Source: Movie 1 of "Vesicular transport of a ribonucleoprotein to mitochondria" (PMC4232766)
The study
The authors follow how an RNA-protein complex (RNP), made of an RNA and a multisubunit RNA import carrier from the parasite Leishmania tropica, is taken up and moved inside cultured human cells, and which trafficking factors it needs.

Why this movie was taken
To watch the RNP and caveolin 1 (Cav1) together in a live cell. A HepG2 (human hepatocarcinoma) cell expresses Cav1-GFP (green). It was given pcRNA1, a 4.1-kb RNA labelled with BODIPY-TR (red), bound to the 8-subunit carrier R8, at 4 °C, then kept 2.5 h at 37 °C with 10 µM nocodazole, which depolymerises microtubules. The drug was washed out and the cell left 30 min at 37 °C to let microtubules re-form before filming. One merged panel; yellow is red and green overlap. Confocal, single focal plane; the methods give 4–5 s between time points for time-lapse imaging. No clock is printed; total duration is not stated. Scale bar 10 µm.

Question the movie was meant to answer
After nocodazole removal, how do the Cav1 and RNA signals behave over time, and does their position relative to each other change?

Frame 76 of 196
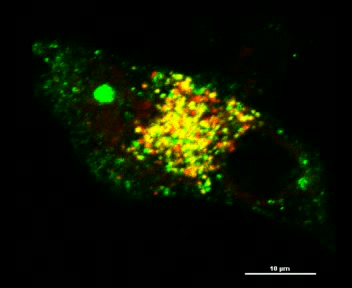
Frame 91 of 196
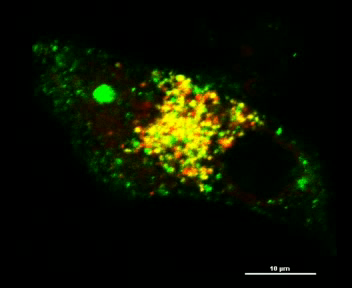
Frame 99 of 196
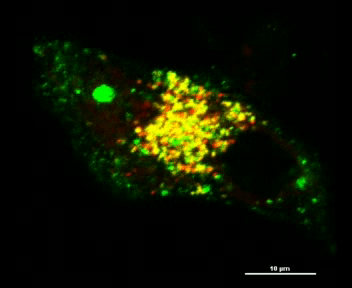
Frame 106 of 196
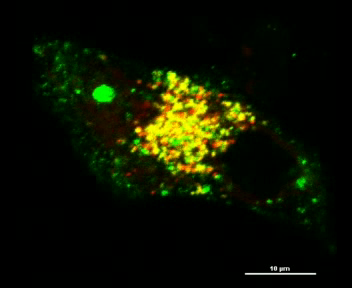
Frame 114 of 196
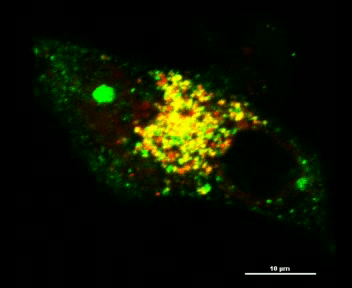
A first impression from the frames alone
One doubly labelled carrier seems to run outward, park for about a minute, then come back on the same path with both labels. A faint spot carrying RNA and Cav1 lies about 2 µm farther out at each of two successive time points, in nearly the same direction. It then stays almost fixed until frame 181, and by frame 189 a similar spot lies about 2 µm back along the same line. Steps of this size in 4-5 s suit kinesin outward and dynein inward on one regrown microtubule, with a tether or motor switch between. If it is one vesicle, RNA and Cav1 share a mobile carrier, which is stronger evidence than overlap inside the crowded core. Identity between time points is inferred.

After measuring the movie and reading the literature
A two-colour vesicle steps out, waits, turns back
In one cell, after the microtubule drug was removed, a single isolated spot carrying both the imported RNA and caveolin appeared to move about 2 µm outward, wait nearly a minute and come about 2 µm back, but with one image every 5 seconds it cannot be proved to be the same vesicle throughout.

Two limits come first. The movie is one cell, one plane and about 5 s per time point, so identity is inferred, not seen. No microtubule, actin or motor was imaged, so the mechanism is untested.

After nocodazole washout most RNA and Cav1 signal sits in a crowded perinuclear cluster, where yellow overlap says little about shared vesicles. A lone two-colour spot on the empty upper margin is more informative. Among 27 real time points it is present at t9-t10, almost absent at t11, about 2.2 µm farther out at t12 and 2.06 µm farther again at t13. It stays within about 0.1 µm for 11 intervals, then moves 0.47 and 1.51 µm back, within 0.16 µm of the outward line. The movie ends before it reaches the cluster.

The first reader was right about outward motion, parking and return, but the spot is present earlier (frame 62), an almost empty time point lies between the outward steps, and the return takes two steps.

Identity was tested against 112 other isolated two-colour spots. For the 2.06-µm step only 3 match as closely, so this step is well supported. At t24-t25, 16 match. At t10-t12 and t25-t26, 44 and 43 match, so intensity gives no support there, and 50 of 102 such spots lack a nearby partner one point later. In favour, the zone never holds two such spots and held none in the first nine points. I put one object at about 70% for t12-t26. Drift, channel shift, bleed-through and repeated points do not explain it.

Elsewhere in the cell a right-margin spot jumps 1.85 µm with both labels. A lower-margin spot runs about 4.3 µm in three steps, and may then reverse by 2.27 µm. Two-colour movement is therefore not unique; reversal rests on one clear and one ambiguous track.

An earlier idea, that the labels separate and re-merge while parked, is withdrawn: the separation is ordinary for this video.

Steps and pauses match virus carriers on microtubules, Cav1 vesicles on actin and, for single steps, diffusion of small vesicles. Only the retraced line favours a track, and that is post hoc. The paper reports fission and fusion here, not tracks; Figs 3, 5, 7 and the supplement show no such event. The behaviour is ordinary; what is left as new is that RNA and Cav1 appear to travel together, unsorted. Faster 3D imaging with labelled microtubules and actin would decide.

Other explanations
1. Different vesicles entering and leaving focus. FOR: 50 of 102 isolated spots lack a partner within 4 px at the next point; weak intensity match at t10-t12 (44 of 112) and t25-t26 (43 of 112); empty t11. AGAINST: never two such spots in the zone, close match at t12-t13 (3 of 112), intermediate position at t25. About 20% for t12-t25, 30% for t12-t26, 50% for t9-t12.
2. Release from a tether and free diffusion. FOR: a 2-µm step in 5 s needs D of only about 0.2 µm2/s (my arithmetic); PMC10587482 measures 0.1-0.3 for small vesicles. AGAINST: the same paper says larger endolysosomal carriers are motor-driven, but this spot's true size is unknown; the return direction is within about 5 degrees of the outward line (about 3% by chance, post hoc, weakened by the narrow cell edge). About 20%.
3. Actin-based run and dwell of Cav1 vesicles (PMC8800513, a check: about 4 µm in 12 s, dwell 50-200 s). Fits run and park equally well. About 25%.
4. Two neighbouring vesicles, one per label: cannot be excluded, because compressed colour video blurs below about 0.3 µm. Red-green separation on this spot (0.05-1.7 px) is ordinary: median 0.71 px in 112 other spots. About 20%.
5. Drift, channel shift, bleed-through, repeated frames: measured and excluded. Under 3%.
The rivals overlap and need not sum to 100.

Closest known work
Nearest: PMC4014599 (opened, passages): mouse polyomavirus in 3T6 cells moves both ways, often on one identical microtubule, mean pause 40 ± 6.5 s, mean fast run 2.5 µm, 6-s sampling, over 200 tracks. Same: step size, pause, reversal. Differs: virus cargo, EGFP-tubulin imaged, Cav1 overlap scored in fixed cells.
PMC8800513 (opened, passages): Cav1-mEGFP vesicles in U2OS run then dwell along actin. Same: run then dwell. Differs: no RNA cargo, no return in the passages read.
PMC10587482 (opened, passages): small vesicles move mainly by diffusion; basis of rival 2.
PMC10662051 (abstract only): reconstituted vesicles run, pause and reverse.
PMC8076160 (abstract only): Cav1 vesicles slide on actin.
PMC4232766 (source, opened): same movie, different event.
Left as new: only that this RNP and Cav1 appear to travel together through one excursion and return, in one cell.

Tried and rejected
Sorting-and-remixing while parked: withdrawn. Red-green separation of 0.84-1.7 px at t13-t17 looked special against the global offset, but 43% of 112 other spots show at least 0.84 px and 30% at least 1.7 px. Global defocus at t11: rejected, contrast unchanged. Drift, channel shift, bleed-through, duplicated points: rejected. Frame-by-frame speeds: not usable, since each time point is repeated 7-8 times. Literature searches for live co-tracking of Cav1 with cargo gave nothing closer.

